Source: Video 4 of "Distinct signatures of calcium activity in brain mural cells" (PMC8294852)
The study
The authors use two-photon microscopy in adult mice and acute brain slices to measure calcium in the mural cells (smooth muscle cells and pericytes) that cover blood vessels of the somatosensory cortex. They compare cell types along the vascular tree and test drugs and neuronal activation.

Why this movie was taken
It is part of the basic description of each mural cell type in vivo, here a venular pericyte on a postcapillary venule. The mouse is Pdgfrb-CreERT2;Rosa26<LSL-GCaMP6s>, imaged through a cranial window, under light isoflurane anaesthesia according to the text, with no stimulus. Three panels show the same field: Merge (left), TxRed (middle; Texas Red Dextran in blood plasma, red in the merge) and GCaMP6s (right; calcium sensor, green in the merge, brighter when calcium rises). Some astrocytes can also express GCaMP6s in this line. Recorded at 11.84 Hz, played at 45 fps; the printed clock runs from 00:00 to 01:28 (read as min:s). Scale bar 10 µm.

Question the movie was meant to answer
Does calcium in an unstimulated venular pericyte change over time and, if so, where in the cell and with what timing?

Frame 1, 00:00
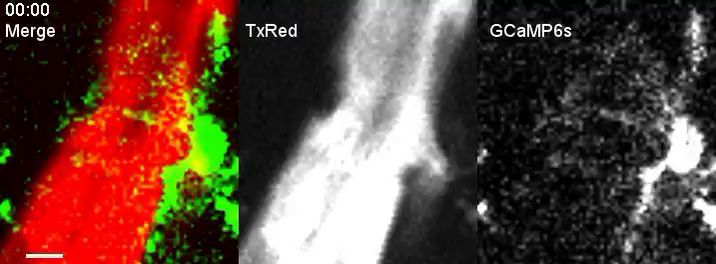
A postcapillary venule collects blood from the capillary bed, and its wall carries pericytes, flattened mural cells that in other work have branched, mesh-like processes and little contractile protein compared with arteriolar smooth muscle. Calcium in such cells can come from internal stores or through membrane channels, and may serve signalling, wall tone or barrier functions. The experiment asks whether it fluctuates without a stimulus, and whether the soma and processes act together or separately.

Plasma labelled with Texas Red dextran fills a lumen roughly 20 to 30 µm wide, and a short plasma-filled stub suggests a small tributary joining here. Beside this junction sits a cell body with strong GCaMP6s signal, probably the venular pericyte soma, with an extension following the vessel edge. A faint, thin strand across the lumen is probably one of its processes wrapping the near wall; the rest of the wall is close to noise. The bright patches farther out in the tissue could belong to astrocytes, and an astrocytic identity for the bright soma is not excluded by this frame.

The soma is therefore much brighter than the processes, but brightness also depends on sensor amount and cell thickness, so one frame cannot separate high resting calcium from a transient under way.

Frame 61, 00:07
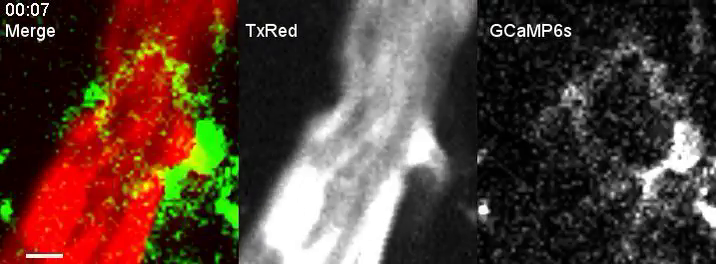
The pericyte's processes are flickering in calcium without a stimulus, and different branches take different turns. GCaMP6s first brightens along the wall just above the soma, in the strand across the venule and in a loop beyond it. By 3 s much of the mesh is lit. It fades by 4 to 6 s, then at 7 s an arch-shaped process lights up while the crossing strand stays near noise. This branch-by-branch pattern suggests local calcium release or entry in thin compartments, rather than one wave sent out from the soma, though the source cannot be seen here.

The soma stays bright but dips around 2 to 3 s, when the mesh is strongest, and recovers by 5 s as the mesh fades. The dip is smooth and the vessel edges stay equally sharp through it, so it is probably a real somatic calcium change running out of step with the branches.

The near-dark wall at 0 s was thus covered by processes too dim to see, and this thin mesh favours a pericyte over an astrocyte. The venule shows no clear diameter change accompanying the flicker.

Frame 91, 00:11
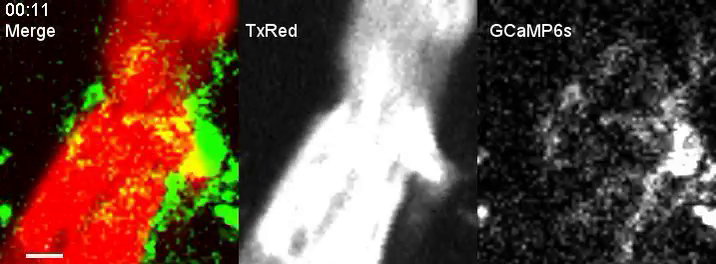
The pericyte's calcium activity moves to other branches as the arch-shaped process quiets. The arch fades unevenly over about 2 s, its far end staying lit longest. Around 9 to 10 s, processes crossing the venule near the soma and along the adjoining wall brighten, and at 11 s part of the crossing strand and the wall process remain visible. Separate branches thus appear to have their own calcium sources, probably local store release or channel entry, with no wave seen leaving the soma.

The soma dips near 10 s as the crossing strand appears, as it did at 2 to 3 s, and recovers by 11 s with the strand still lit. Fall and recovery each take about a second and the vessel edges stay sharp, so this is probably real somatic calcium on its own time course rather than tissue movement.

In the lumen, dark streaks of red cells, which exclude the dextran, give way to mostly plasma at 11 s. This reflects uneven red-cell flow; the venule shows no clear diameter change.

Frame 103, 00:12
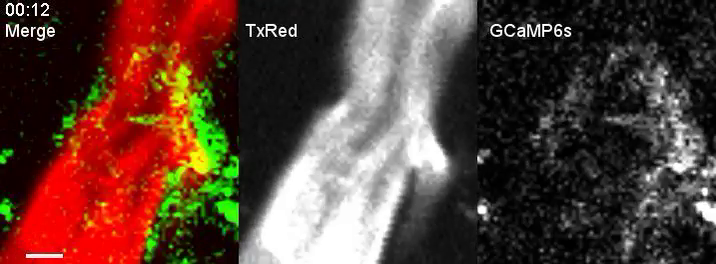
The pericyte's thin processes stay faintly active through this second, with no new strong transient. The wall process running up the venule from the soma becomes the clearest part of the mesh, the crossing strand stands out as a short thin line, and the arch is only a weak outline. The process along the wall on the other side of the soma brightens briefly just after 11 s, then weakens, which fits branch-level calcium but is close to the noise.

The soma holds its signal at first, then dims by 12 s while the strand and wall process keep theirs, probably another fall in somatic calcium that the branches do not share. The tributary outline flickers from one moment to the next, as passing red cells would make it do, whereas the somatic signal changes smoothly over about a second.

Red cells return after the plasma-rich moment, flowing in dark lanes beside plasma streams. This fits laminar inflows merging at the junction, and the main venule shows no clear constriction.

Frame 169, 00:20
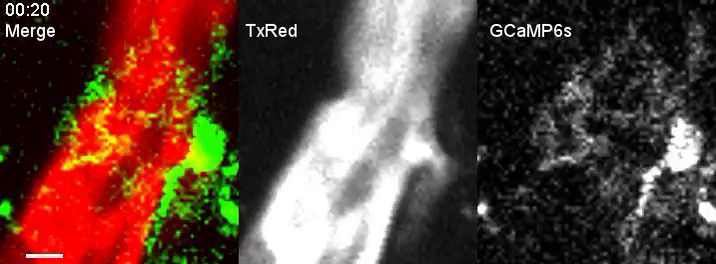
The pericyte's calcium rises again in separate places at separate times, and two neighbouring domains on the opposite wall fire independently. An upper patch, beside the arch, brightens at 13 to 14 s together with the crossing strand and fades over about 3 s. As it fades, a lower patch, straight across from the soma, lights at 17 s with the upper one nearly dark. At 18 to 19 s the wall process just above the soma flares, then the upper patch returns at 19 s, and by 20 s the lower branches join it. This suggests local sources that reload within seconds, perhaps store release sites, with activity possibly spreading into neighbouring branches.

The soma and the process running down the wall from it brighten together at 15 s and again at 20 s, as expected if they share cytoplasm. The rest of the mesh does not follow: the upper patch is bright with the soma dim at 13 to 14 s and bright with it at 19 to 20 s, while at 18 s the soma is at its lowest so far as the wall process flares.

The venule shows no clear constriction.

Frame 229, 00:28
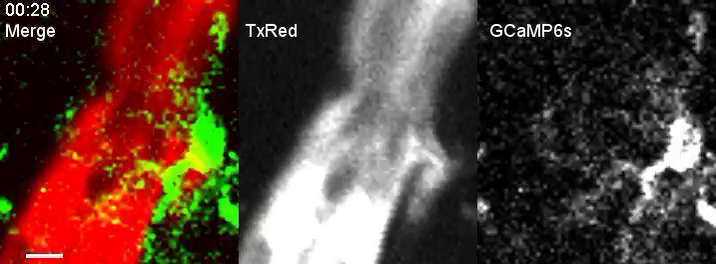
The pericyte's activity moves around the wall, still branch by branch. The opposite-wall net fades by 21 s as the process running up the wall from the soma and the crossing strand brighten, peaking at 22 s. At 23 s the lower patch of the opposite wall fires alone; it was also lit at 17 and 20 s, so it has refired about every 3 s, while the upper patch, last lit at 19 to 20 s, stays quiet. Neighbouring domains on one wall thus keep separate timing, as local sources that recover and refire would.

The soma dips at 23 to 24 s, is bright again from 25 s, and the wall process above it flares once more at 26 s. By 28 s a short process next to the soma is bright, yet the distant mesh stays faint: strong somatic signal does not recruit the whole cell.

A dark, plasma-excluding body takes shape below the junction. It creeps about 3 µm along the venule in these 8 s while red cells sweep past, so it may be a leukocyte held to the wall rather than free red cells. On the opposite wall a second dark bulge pushes into the plasma, trimming the upper lumen locally from about 25 to 23 µm. The rest of the venule keeps its width, so this is probably another attached cell and not constriction.

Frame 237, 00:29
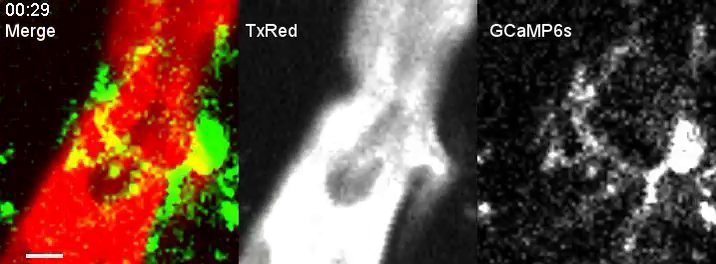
The pericyte's opposite-wall mesh fires again, and more of it lights at once than at 28 s. The soma and its downward process, after a short dip, brighten first; within about half a second an arched process and its side branch light together, along some 35 µm of connected branches. The signal then shows farther up the arch by 29 s, while a lower branch breaks into faint spots. The lower patch last fired at 23 s and the upper one at 19 to 20 s, so both domains, separate before, now join one event.

A faint, nearly continuous line links the soma's process to the arch through the curved limb below the crossing strand. The arch is brighter than this link from the first, which favours local onset, but the somatic rise just before it leaves a fast spread from the soma possible. The soma then looks steady, near display saturation.

The plasma-excluding body keeps its position over this second while surrounding plasma brightens and red-cell lanes change, as an attached leukocyte would. The main venule shows no clear constriction.

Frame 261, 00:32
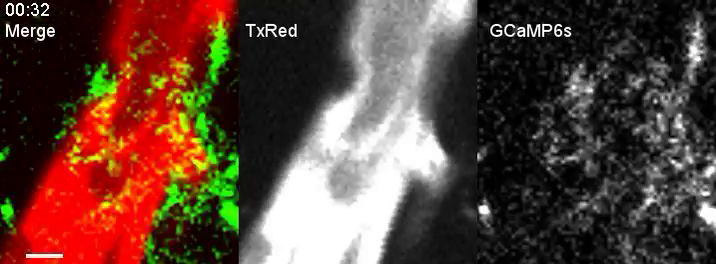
The pericyte's opposite-wall transient gives way to activity on the soma side, now with a hint of direction. Still at 29 s, the arch weakens where it was brightest as signal appears at its apex and down its other limb toward the soma. By 30 s the wall process just above the soma is rising, and it peaks at about 31 s. The signal thus covers roughly 40 µm in a little over a second, which fits calcium spreading along a connected process toward the soma, or neighbouring sources firing in turn.

The soma fades steadily from near saturation to less than half that signal over about 3 s, and the process below it fades too, as calcium clearance and slow GCaMP6s decay would produce. The fine mesh over the adjoining wall stays sharp, so this is probably a real fall in somatic calcium; the bright outline shrinks as the soma drops below saturation.

The plasma-excluding body changes shape but stays attached, which favours an adhering leukocyte over freely flowing cells. Away from the bulge on the opposite wall, the venule shows no clear constriction.

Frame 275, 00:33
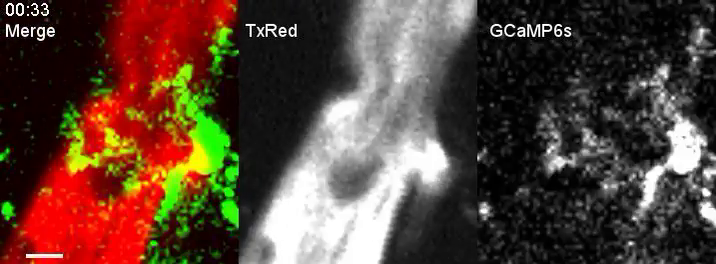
The pericyte's soma and the processes joined to it brighten together, most likely in a new calcium rise. Soma, downward process and the wall process above them climb over about three quarters of a second, from a low that followed several seconds of smooth decay. The opposite-wall mesh stays sharp and in place meanwhile, so refocusing is a poor explanation. Shared timing fits calcium filling the soma and its thick neighbouring processes as one compartment.

The process running up the wall from the soma is brightest just after the soma returns, then partly fades while the soma stays near saturation, which suggests a local transient of its own. The opposite-wall net shows before the soma returns, dips, then persists with it, so it does not need somatic signal.

A second round plasma-excluding body appears briefly higher in the venule and is gone within a fraction of a second, as a cell carried by the flow would be, while the roughly 10 µm body below it remains. That contrast makes an adhering leukocyte more plausible. Away from the bulge on the opposite wall, the venule shows no clear constriction.

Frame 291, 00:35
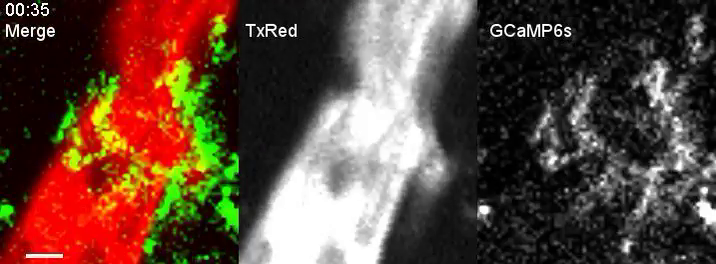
The pericyte's opposite-wall net fires again while the soma fades, so the two ends of the cell again behave differently. The net weakens to near noise by early 35 s, with the soma side still visible. Within a fraction of a second, two roughly parallel branches then light up, about 7 s after the strong 28 to 29 s event. This fits a local source refiring, although the net's weaker activity at 31 and 33 s makes the interval irregular. The process running up the wall from the soma brightens with it, so more than one site is active, but no wave is seen crossing between them.

The soma loses its signal over about 1.5 s, slow enough to fit falling calcium and GCaMP6s decay; its outline shrinks as it drops below saturation. The net rising sharply in the same moments argues against the tissue simply leaving the focal plane.

The plasma-excluding body persists until the end, when it pales as plasma brightens at the junction. Away from the bulge on the opposite wall, the venule shows no clear constriction.

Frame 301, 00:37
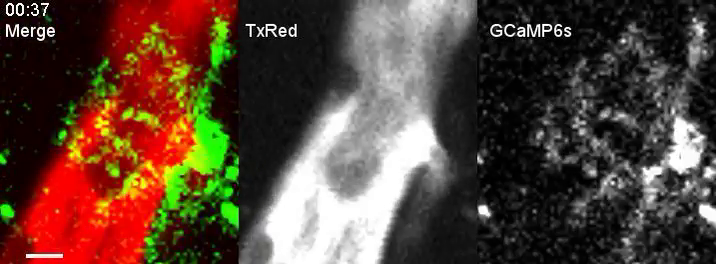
The pericyte's opposite-wall transient runs its course and dies away while the soma brightens, again without the two ends following each other. The net stays bright into 36 s as the crossing strand lights up, briefly joining it to the active wall process above the soma. Signal is already present at both ends, so this gives no direction of spread. One net branch then outlasts its neighbours and the strand, and the net is faint by 37 s. That decay of about a second or more fits calcium clearance plus slow GCaMP6s decay.

The soma rises from dim to near saturation over about a second, probably a real somatic transient since the mesh keeps its shape and position. The strand is visible in part again at 37 s, but the net does not refire with the soma bright.

The plasma-excluding body has rounded up to roughly 12 µm and has crept about 2 µm along the venule since 28 s. Slow movement independent of the blood stream fits an attached leukocyte that crawls. By 37 s a plasma-poor, probably red-cell-rich stream reaches it. Away from the bulge on the opposite wall, the venule shows no clear constriction.

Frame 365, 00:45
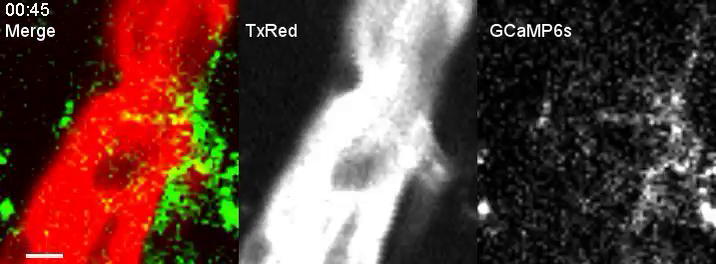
The pericyte's activity withdraws from the opposite wall and settles on processes near the soma. Patches of the opposite-wall net are still lit at 38 to 39 s and fade by 41 s. No comparable burst follows by 45 s, so the local sources seem to fire irregularly, though brief events could fall between samples.

The soma dims to a low near 40 s, returns at 41 s, then falls to weak signal by 45 s, each time over a second or more. With the soma weak, a process below it and a branch across the venule show at 42 s, the crossing strand at 43 s, and the strand joined to the wall process at 45 s. These branches therefore need no matching somatic rise.

The plasma-excluding body remains even when bright plasma surrounds it at 45 s, but it is not fixed: it has advanced about 3 µm since 28 s, roughly 10 µm/min, toward the narrower end of the venule. That is the behaviour of a leukocyte crawling on the wall; in other work, patrolling monocytes crawl in venules at about 9 to 19 µm/min [PMC5742122]. The bulge on the opposite wall moves the same way, locally narrowing the upper lumen to about 21 µm, so it is probably a second crawling cell. The vessel below the junction keeps its width.

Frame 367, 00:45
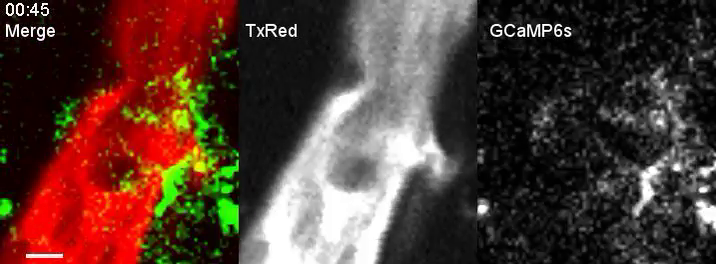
The pericyte's calcium signal concentrates in one short, forked process below the tributary, next to the soma. Within a second this process goes from diffuse, weak signal to a sharp bright line, while the wall process above the junction stays patchy and the crossing strand breaks into fainter pieces. The full soma outline does not return, so this is probably another local transient in a thin branch. The opposite-wall net gives only faint, diffuse signal, with no burst.

The blood changes more clearly: red cells now fill the stream from the upper venule, dimming its plasma, while bright plasma persists along the opposite wall and where the tributary enters. This fits two inflows of different haematocrit meeting with little mixing. The plasma-excluding body keeps its position and size through this brief change, which further favours a cell attached to the wall over one carried by the stream. No part of the wall constricts with the dimming, which therefore reflects cell content rather than wall tone.

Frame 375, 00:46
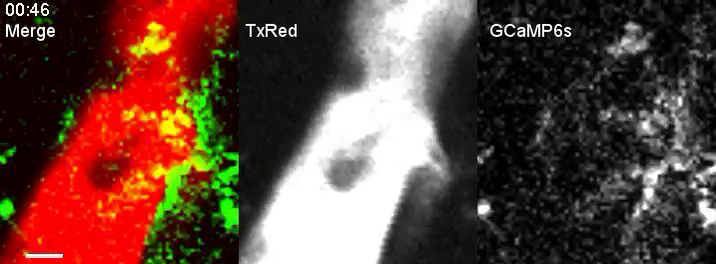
The pericyte activates another part of its mesh: a patch over the upper venule, near noise a second ago, shows faint scattered signal and then brightens within a fraction of a second. Bright spots also appear where the crossing strand meets the soma side. The forked process below the tributary stays lit but becomes more diffuse, and the opposite-wall net remains faint. This again fits separate local calcium sources, with no wave seen leaving the forked process. Bleed-through from plasma is unlikely, since equally bright lumen elsewhere carries no such signal.

Red-cell lanes persist through most of the second, then a plasma-rich stretch fills the junction almost at once, probably a gap in red-cell supply. The plasma-excluding body remains, with a short tail toward the upper venule, the direction in which it has been creeping. Persisting without surrounding red cells strongly favours an attached leukocyte; the tail could be a leading membrane extension or passing red cells. The wall itself shows no clear constriction.

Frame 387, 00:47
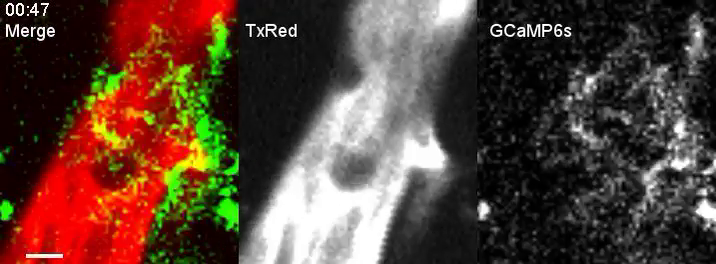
The pericyte's opposite-wall net becomes active again after about 9 s with no clear burst, while the upper-venule patch dies away. The patch shrinks to faint scattered signal within about half a second, quick for GCaMP6s, so it was probably a small, brief event close to the noise. The processes on the soma-side wall, just above the soma and high on the venule, then brighten. Roughly half a second later the opposite-wall arch emerges from near noise, strongest first at the vessel edge and then along its curved lower limb. Signal was already present in that limb, so spread along it is only a possibility.

The full soma outline stays absent and the crossing strand is only patchy, which again favours local sources over a wave from the soma.

Red-cell lanes replace the plasma-rich stretch, while plasma from the tributary stays bright. The round plasma-excluding body is still there through this change too, as a leukocyte attached to the wall would be. The wall shows no clear constriction.

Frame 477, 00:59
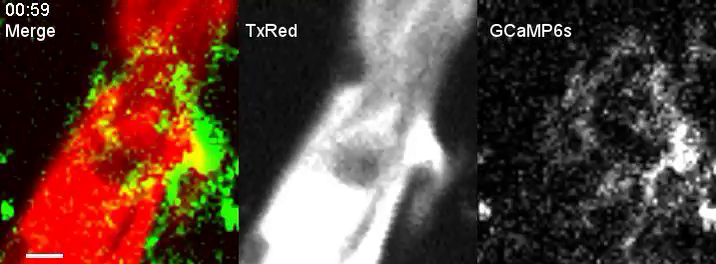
The pericyte's activity returns to the soma, which now cycles every few seconds while the opposite wall gives one lasting event. The arch breaks into diffuse signal by 49 s as the lower patch straight across from the soma lights up and stays active to about 52 s. The soma, briefly up at 48 s, is low again when that patch starts, then jumps to near saturation at 51 s. It weakens at 53 s, recovers by 55 to 57 s, and partly fades at 59 s as the wall process above it brightens. With the soma bright at 55 s, the opposite wall is almost quiet, so somatic signal again does not recruit the distant mesh.

The tributary looks much alike at 49 and 57 s, yet the soma is dim at one and bright at the other, as expected if these swings are real somatic calcium.

The probable leukocyte moves about 2 µm farther along the venule in these 12 s, still roughly 10 µm/min, and its outline softens from 55 s, perhaps as it flattens. The bulge on the opposite wall advances in the same direction. The venule below the junction shows no clear constriction.

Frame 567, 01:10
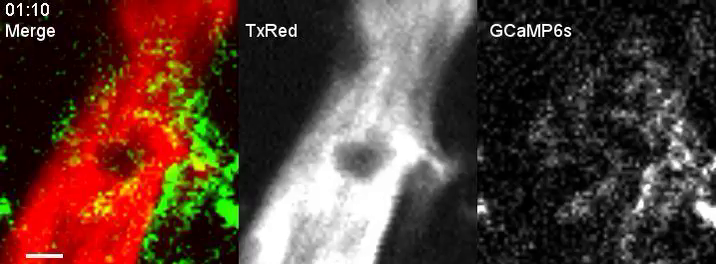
The pericyte begins this stretch active at several sites and ends it active mainly around the soma. At 1:00 to 1:01 the lower patch of the opposite wall gives one of its strongest signals yet, as the soma nears saturation together with a process high on the upper venule wall; the arch's apex follows at 1:02. These fade by 1:02 to 1:04, though the wall process just above the soma stays visible. At 1:05 to 1:06 the soma recovers, then that wall process flares and the fork below the tributary brightens, while the opposite wall goes almost silent. The fork still outshines the soma at 1:08, which fits a local source in the branch, and by 1:10 only weak, scattered signal remains.

The tributary looks similar at 1:01 and 1:04 despite very different somatic signal, again favouring a real calcium fall. The hollow soma outline at 1:02 and 1:06 probably reflects sensor excluded from the nucleus.

The probable leukocyte keeps creeping toward the upper venule, another 1 to 2 µm, and regains a sharp outline, so its earlier softening was probably not lasting flattening. The bulge on the opposite wall moves on too. Below the junction the venule shows no clear constriction.

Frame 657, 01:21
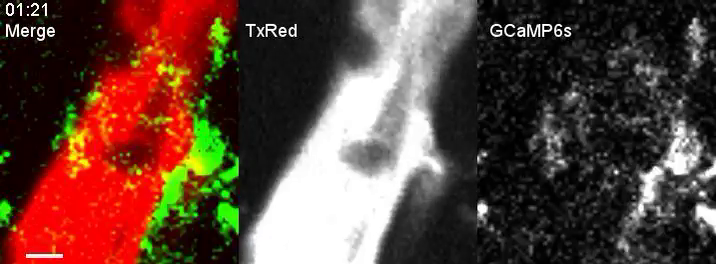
The pericyte becomes active again at several sites, still without one common rhythm. At 1:11 the opposite-wall arch and its lower limb flare in one of the strongest events there, starting on the arch and reaching the limb toward the soma about half a second later, while the soma gives only a small rise. By 1:12 the wall process above the soma and the mesh over the junction are brighter. The soma is low at 1:13, then climbs to near saturation within about half a second at 1:14, as the lower opposite-wall patch stays lit to 1:16. Both fade by 1:17; the soma returns at 1:20 and the fork at 1:21, with a process high on the upper wall. This fits partly independent local sources that can sometimes overlap.

The probable leukocyte has crept on by about 3 µm in these 11 s, still around 10 to 15 µm/min, and now lies beside the tributary mouth. In other work, leukocytes that look still at first also crawl in cortical venules, around a microstroke [PMC9128835]. At 1:21 a red-cell-rich lane reaches it beside a broad plasma stream, consistent with laminar inflows. The bulge on the opposite wall has also moved on, and the lumen it had narrowed is about 25 µm wide again: the narrowing travelled with the bulge and was not constriction.

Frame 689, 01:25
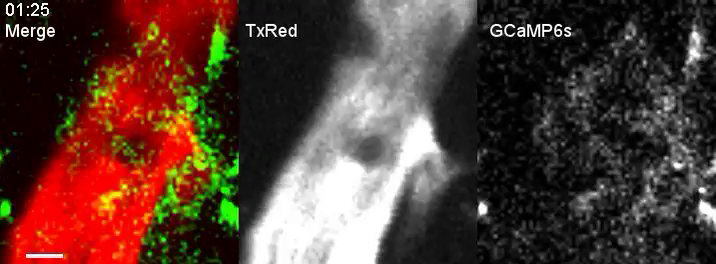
The pericyte's activity leaves the soma and appears in turn around the venule wall. As the soma dims by 1:22, a hooked process just above it on the same wall brightens sharply at 1:23, with the opposite wall almost quiet. The hook breaks into diffuse signal as faint mesh appears around the upper junction, and about 1.3 s after the hook, the opposite-wall arch lights up at 1:24. By 1:25 the arch has faded and a process high on the upper venule wall is bright.

This order could be calcium travelling through connected processes from the soma side, or separate sources firing in succession. The upper part of the arch on the opposite wall begins to rise slightly before the apex that joins it to the hook, so a simple wave over the apex is unlikely and separate sources fit better.

Red cells dilute the plasma by 1:25. The probable leukocyte keeps moving toward the upper venule, passing the tributary mouth, and briefly looks smaller and rounder, as a crawling cell changing shape would. The venule wall shows no clear constriction.

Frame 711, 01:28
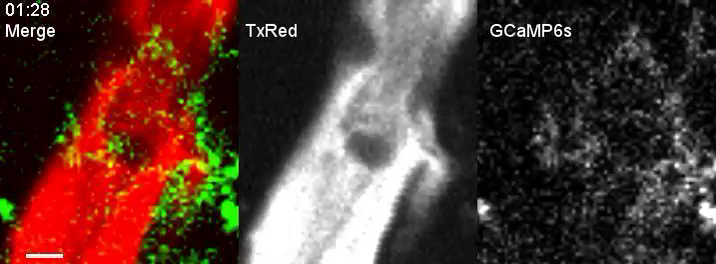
The pericyte ends the recording in a quiet phase, with weak local activity and no cell-wide event. The process high on the upper venule wall fades over about 2 s, consistent with calcium clearance and slow GCaMP6s decay. The wall process just above the soma shows modestly at 1:26, then a small opposite-wall patch and diffuse signal in the fork below the tributary appear at 1:27. The soma stays at its lowest level of the movie throughout, so these branches again need no somatic rise, although all are near noise.

Over the whole movie, calcium in this unstimulated pericyte changes irregularly: the soma and its adjoining process tend to rise together, while the distant mesh fires branch by branch on its own timing. Local sources probably explain this, but store release and channel entry cannot be told apart.

The probable leukocyte has crept about 13 µm along the venule since 25 s, at about 11 µm/min, and the rounded bulge on the opposite wall has moved a similar way. Both still change shape and advance as red-cell lanes shift around them, so they are probably crawling cells. The venule wall shows no clear constriction, giving no sign that this calcium drives contraction.

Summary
A postcapillary venule is wrapped by a pericyte whose soma sits beside a tributary junction and whose thin processes form a mesh over the wall. Without a stimulus, this cell's calcium rose and fell irregularly. The soma gave about 19 rises in 88 s, roughly one every 4 s, most often climbing in about a second or less and fading over 1 to 3 s; the process running down from it tended to rise with it. The rest of the mesh fired branch by branch: much of it by 3 s, an arch at 7 s, and two neighbouring patches on the opposite wall with separate timing, the upper near 14, 19, 29, 36 and 48 s, the lower near 17, 20, 23, 29, 34, 36 and 50 s and at 1:00. The strongest event of the arch's lower limb came at 1:11 and a last clear arch at 1:24. Local store release or channel entry probably drives these events, but the movie cannot separate them. Meanwhile a probable leukocyte crept about 13 µm along the lumen, and a plasma-excluding bulge moved along the opposite wall. The wall did not clearly constrict. The cell ended quiet at 1:28.

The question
Largely answered for this cell. Calcium in the unstimulated venular pericyte does change over time, in soma and processes. The somatic swings are probably real: they are smooth, the mesh and vessel edges stay in place and equally sharp, and the flickering tributary outline does not follow them. Soma and adjoining process are linked, whereas the wall process above the soma, the crossing strand and most of the distant mesh show no clear relation to the soma. At 28 s the soma is bright and the mesh faint; at 47 s the net is lit while the soma is low. Some events span several branches, as at 28 to 29 s, when signal passed around the arch to the soma side in little over a second. Spread against recruitment, true amplitudes near display saturation, and generality beyond one cell remain unsettled. In other work, mid-capillary pericyte transients are also confined to microdomains and depend on Orai, ryanodine and IP3 receptor channels [PMC10164186].

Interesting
First, a round, plasma-excluding body of roughly 11 to 12 µm creeps about 13 µm from 25 s to the end, near 11 µm/min, while red cells stream past. The bulge on the opposite wall moves the same way, locally narrowing the upper lumen from about 25 to 21 µm and then releasing it. These are very probably two crawling leukocytes; patrolling monocytes in other venules crawl at about 9 to 19 µm/min [PMC5742122]. Both head for the narrower end, probably against the flow, since bright tributary plasma runs the other way. Leukocyte labelling, adhesion-blocking antibodies and comparison away from the window could test identity and whether surgery causes it.

Second, the crawling cells pass beneath the very branches that flicker. Contact or secreted signals might raise pericyte calcium locally, but nothing here shows cause. Comparing event rates with and without labelled leukocytes on the wall would test it.

Third, two adjacent patches refire every 3 to 6 s early, then irregularly, suggesting separate local sources that recover. I am fairly sure they are local, unsure of the mechanism. Store depletion or channel block would test the source, and fast volumetric imaging the spread.

Fourth, repeated calcium events bring no clear wall constriction, suggesting a role other than contraction, such as barrier or adhesion signalling. This is tentative, because small changes could be missed.

